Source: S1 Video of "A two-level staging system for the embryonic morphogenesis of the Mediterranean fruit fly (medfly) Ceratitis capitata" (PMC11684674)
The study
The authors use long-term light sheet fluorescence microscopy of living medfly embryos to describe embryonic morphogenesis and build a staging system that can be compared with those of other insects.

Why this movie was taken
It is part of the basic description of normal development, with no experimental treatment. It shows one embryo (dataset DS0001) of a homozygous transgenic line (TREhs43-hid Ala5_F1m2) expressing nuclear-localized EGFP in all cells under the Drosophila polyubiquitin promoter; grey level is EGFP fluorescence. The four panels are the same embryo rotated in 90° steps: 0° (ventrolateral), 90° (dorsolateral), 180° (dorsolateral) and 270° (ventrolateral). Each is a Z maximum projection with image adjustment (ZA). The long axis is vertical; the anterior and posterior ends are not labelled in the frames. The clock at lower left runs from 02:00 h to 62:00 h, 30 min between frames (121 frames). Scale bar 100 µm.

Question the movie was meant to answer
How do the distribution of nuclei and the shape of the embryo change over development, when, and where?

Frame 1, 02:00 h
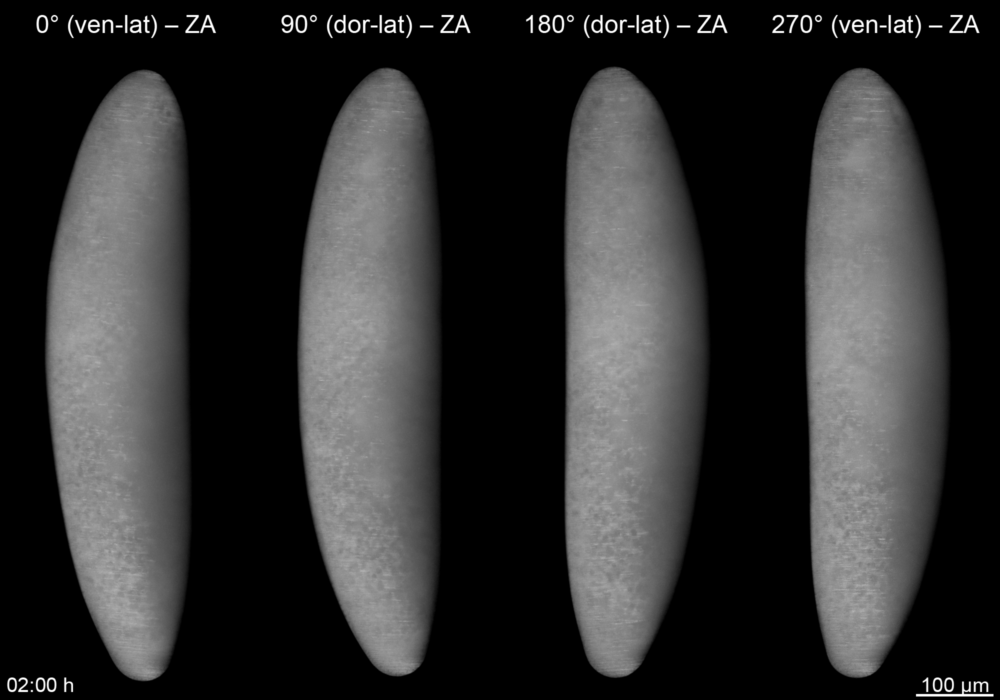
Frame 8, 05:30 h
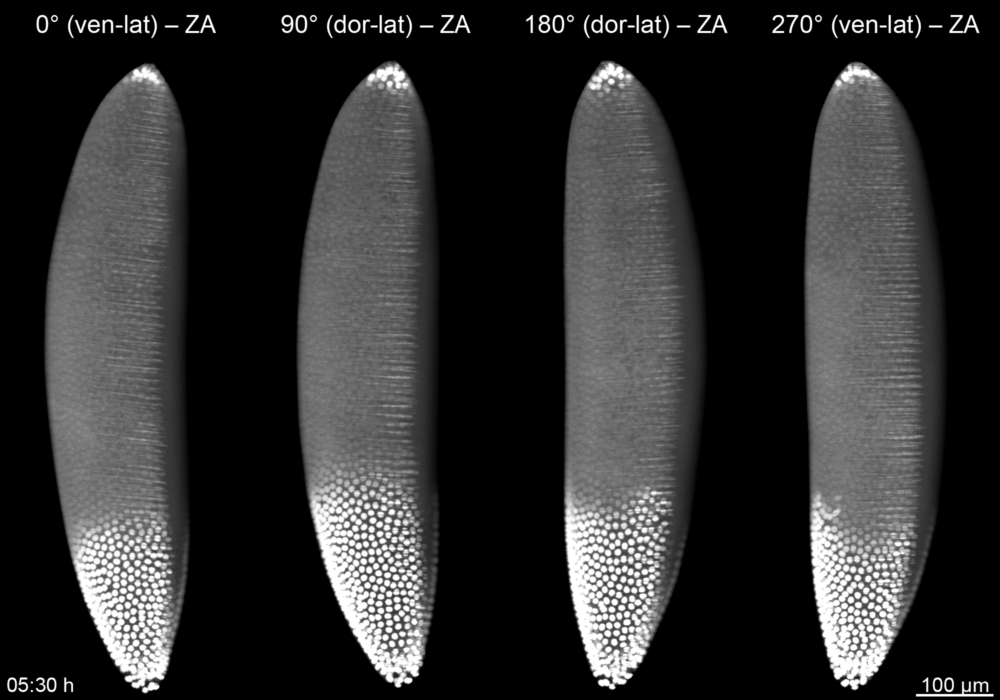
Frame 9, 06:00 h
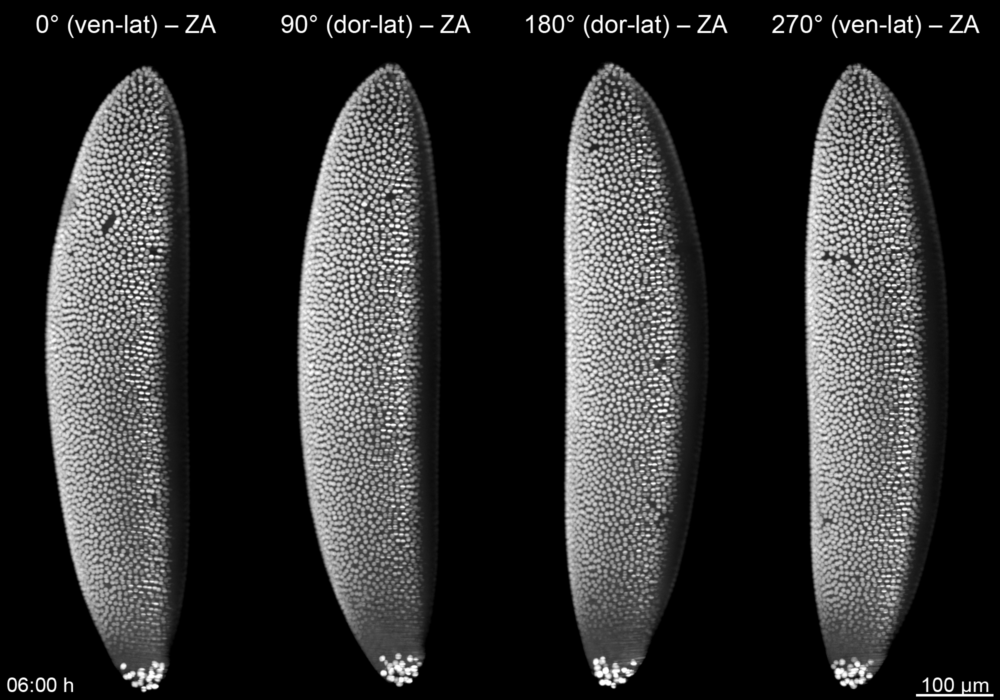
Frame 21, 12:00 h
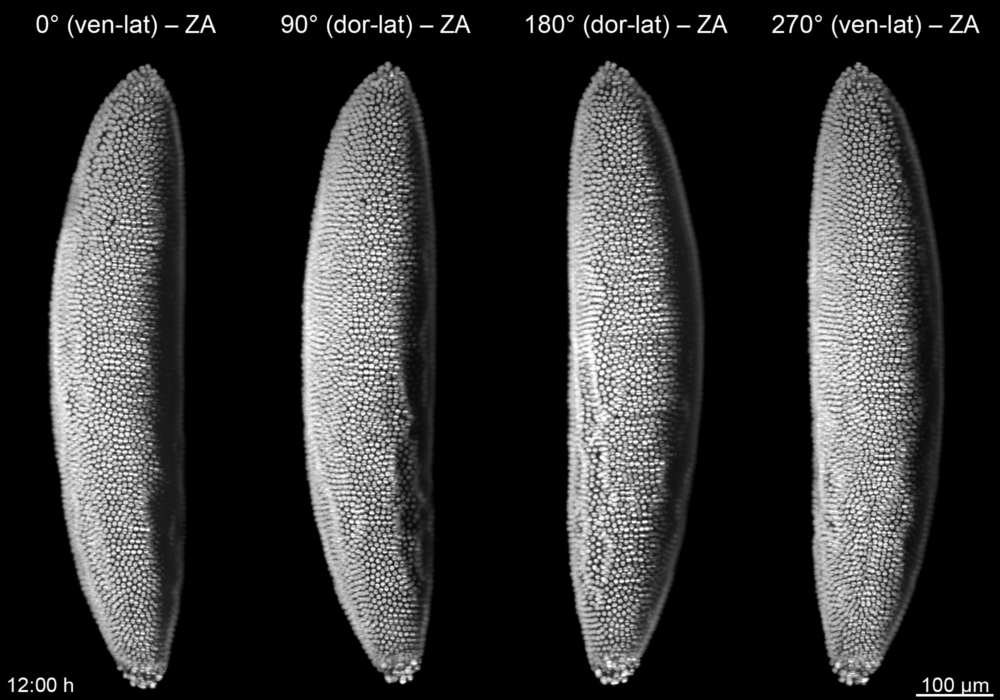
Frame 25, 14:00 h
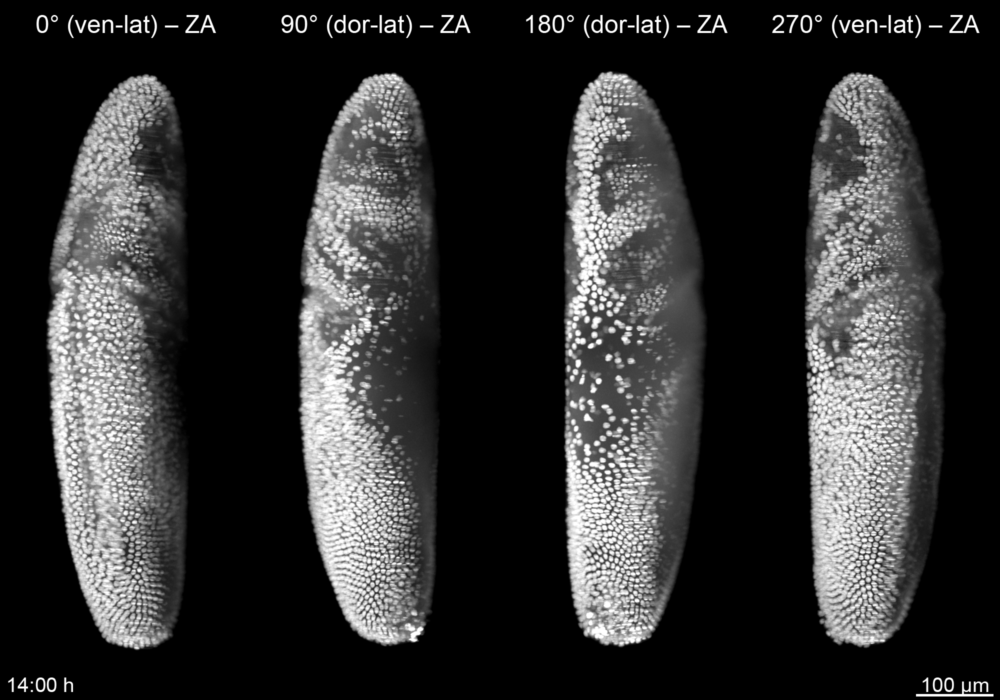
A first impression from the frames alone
A sharply bounded posterior zone and a tiny anterior cap delay the last syncytial division. Seen in frames: at 05:30 h EGFP is diffuse along most of the cortex but nuclear in the posterior somatic zone and at the extreme anterior tip. Posterior nuclei look larger and brighter than at 05:00 h, as if they continued to import EGFP in a prolonged interphase. At 06:00 h only the cortex beside the pole cells is still diffuse. The zone is strongly unequal at the two ends, and its front border lies slightly farther forward in the 90° view. Established knowledge: Drosophila waves commonly start at the poles, and a higher nucleus-to-cytoplasm ratio slows the late cycles. The notes' 05:00 h density estimates are higher at the posterior than in the middle. Inference: local nuclear density could set the delay, although a posterior cytoplasmic determinant or terminal signalling could do so too.

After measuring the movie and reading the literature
Medfly nuclei divide late at both ends
In two early medfly embryos, nuclei at both tips entered the last shared round of division later than those in the middle, over a wide zone at the rear and a smaller, variable one at the front.

What could not be tested comes first: with frames 30 minutes apart, two embryos and no perturbation, neither the starting point, the direction of travel nor the cause of the delay can be settled.

Before cells form, the medfly embryo is a sheet of nuclei dividing in a shared cytoplasm. The first reader saw a rear zone and a small front tip lag in the last of these divisions. The pixels bear this out. At 05:30 h EGFP is spread through most of the cortex, as expected when nuclear envelopes open, but is nuclear behind about 64-74% of egg length and in the foremost 2-4%. Half an hour later only a band beside the pole cells is diffuse. The rear nuclei are undivided: density is 0.84 at 05:00, 0.88 at 05:30 and 1.77 per 100 µm² at 06:30. So are those at the front: tip nuclei stay widely spaced in three of four views and number 96 afterwards against 73 before. Their extra brightness is not evidence of long import, because most are display-saturated.

The second embryo, DS0002, repeats it: two late ends in all four views at 06:00 h, while small nuclei already re-form mid-length. That is 2 of 2 embryos for division 13. Its front cap is much larger, 8-20% of length. Division 12 is less certain: DS0001 shows a similar layout, DS0002 only a narrow gap in two of four views, and the diffuse cortex might be leaving the previous division.

Some results limit the reading. In DS0001 the front tip has finished while the rear has not, so the ends do not finish together. In DS0002 at 06:30 h no end is clearly still dividing by threshold.

Crowding was the reader's first explanation. Density rises gently toward the rear, but late and early regions within a half do not differ significantly (three tests, p=0.16-0.54), and the late front cap of DS0002 is no denser than its neighbours. Crowding alone looks a poor account, but a contribution is not excluded.

The paper already reports a wave 'from anterior to posterior', illustrated by this embryo. That fits the rear but omits the front tip; Figs 1, 2, 3, 8, S1 Fig and S1-S5 Tables add nothing on it. The nearest opened comparison, Drosophila, has two fronts moving in from the poles; here the middle goes first. A honey bee abstract describes changes spreading from an anterior centre to both poles, and Callaini's 1987 medfly study could not be read. This is a modest addition to a wave already reported.

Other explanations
1. Display, focus or projection artefact: about 0.02. Four views agree, normal frames bracket it, density doubles, it recurs in DS0002.
2. End nuclei already divided and re-formed: about 0.01. Excluded by density and tip counts.
3. Local density as sole cause of the delay: about 0.2. For: DS0001 density rises from about 0.7 anteriorly to 0.9 posteriorly, and both posterior AUCs are above 0.5 (0.61, p=0.20; 0.63, p=0.16). Against: neither is significant, and the late DS0002 anterior cap is not denser than its neighbours (0.77 vs 0.81; AUC 0.44, p=0.54). Bins are few and not independent, and tests within each half remove the overall gradient, so a contribution is not excluded.
4. Terminal or posterior cytoplasmic cue, or end geometry: about 0.4; untested. Variable cap size speaks against a fixed anterior boundary.
5. Start at variable interior site(s), ends reached last: about 0.4; untested. For: variable cap, irregular fronts, patchy re-forming nuclei in DS0002. Against: no start site resolved.
6. A purely anterior-to-posterior order, as the paper says: about 0.05 taken literally, since in 2 of 2 embryos the anterior tip enters after its neighbouring cortex. It remains right as a description of the larger trend: the posterior finishes last in DS0001.
7. Sequential view acquisition tilting the front: unlikely; front positions are not monotonic in view order.
No rival cause can be decided without minute-scale imaging or perturbation.

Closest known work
Nearest opened: PMC11684674 (source): same embryo, reports an anterior-to-posterior wave. Left as new: the late anterior tip in 2 of 2 embryos, its variable size, and the front positions and density comparison.
- PMC3813724 (Drosophila wavefronts, passages opened): two wavefronts, one from each pole, moving inward. Same: two fronts; differs: opposite order (ends first).
- PMC3616919 (search abstract only): Drosophila waves initiate at the poles.
- PMC9200851 (companion data paper, passages opened): same datasets, 23±1 °C; passages read time only completion of division 13.
- PMC9259616 (cricket, passages opened): cycle length rises with local density; not clearly seen here.
- PMC12678481 (Drosophila shkl, passages opened): unequal density gives a partial extra division in sparse regions.
- PMC2826288 (medfly early development) and PMC12505272 (honey bee imaging), passages opened: nothing found on wave direction.
- Honey bee SEM abstract quoted in S1 Table: changes spread from an anterior centre to both poles, with three mitotic waves; closest in kind, not opened.
- Callaini 1987 on medfly cleavage (cited in S3): not opened; could already describe this.

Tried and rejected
Loose peak counts gave noise densities in diffuse cortex; only regions with clear nuclei are used. Nucleus/background EGFP ratio as a measure of prolonged import was dropped because late-zone nuclei saturate. Contrast enhancement found re-forming nuclei in DS0002 but no start site in DS0001. Density test: no significant difference in any of three comparisons; the fourth (DS0001 anterior) had too few late bins. The contrast threshold did not show a clear late end in DS0002 frame 10. Tephritid and germ-plasm searches gave nothing on topic.

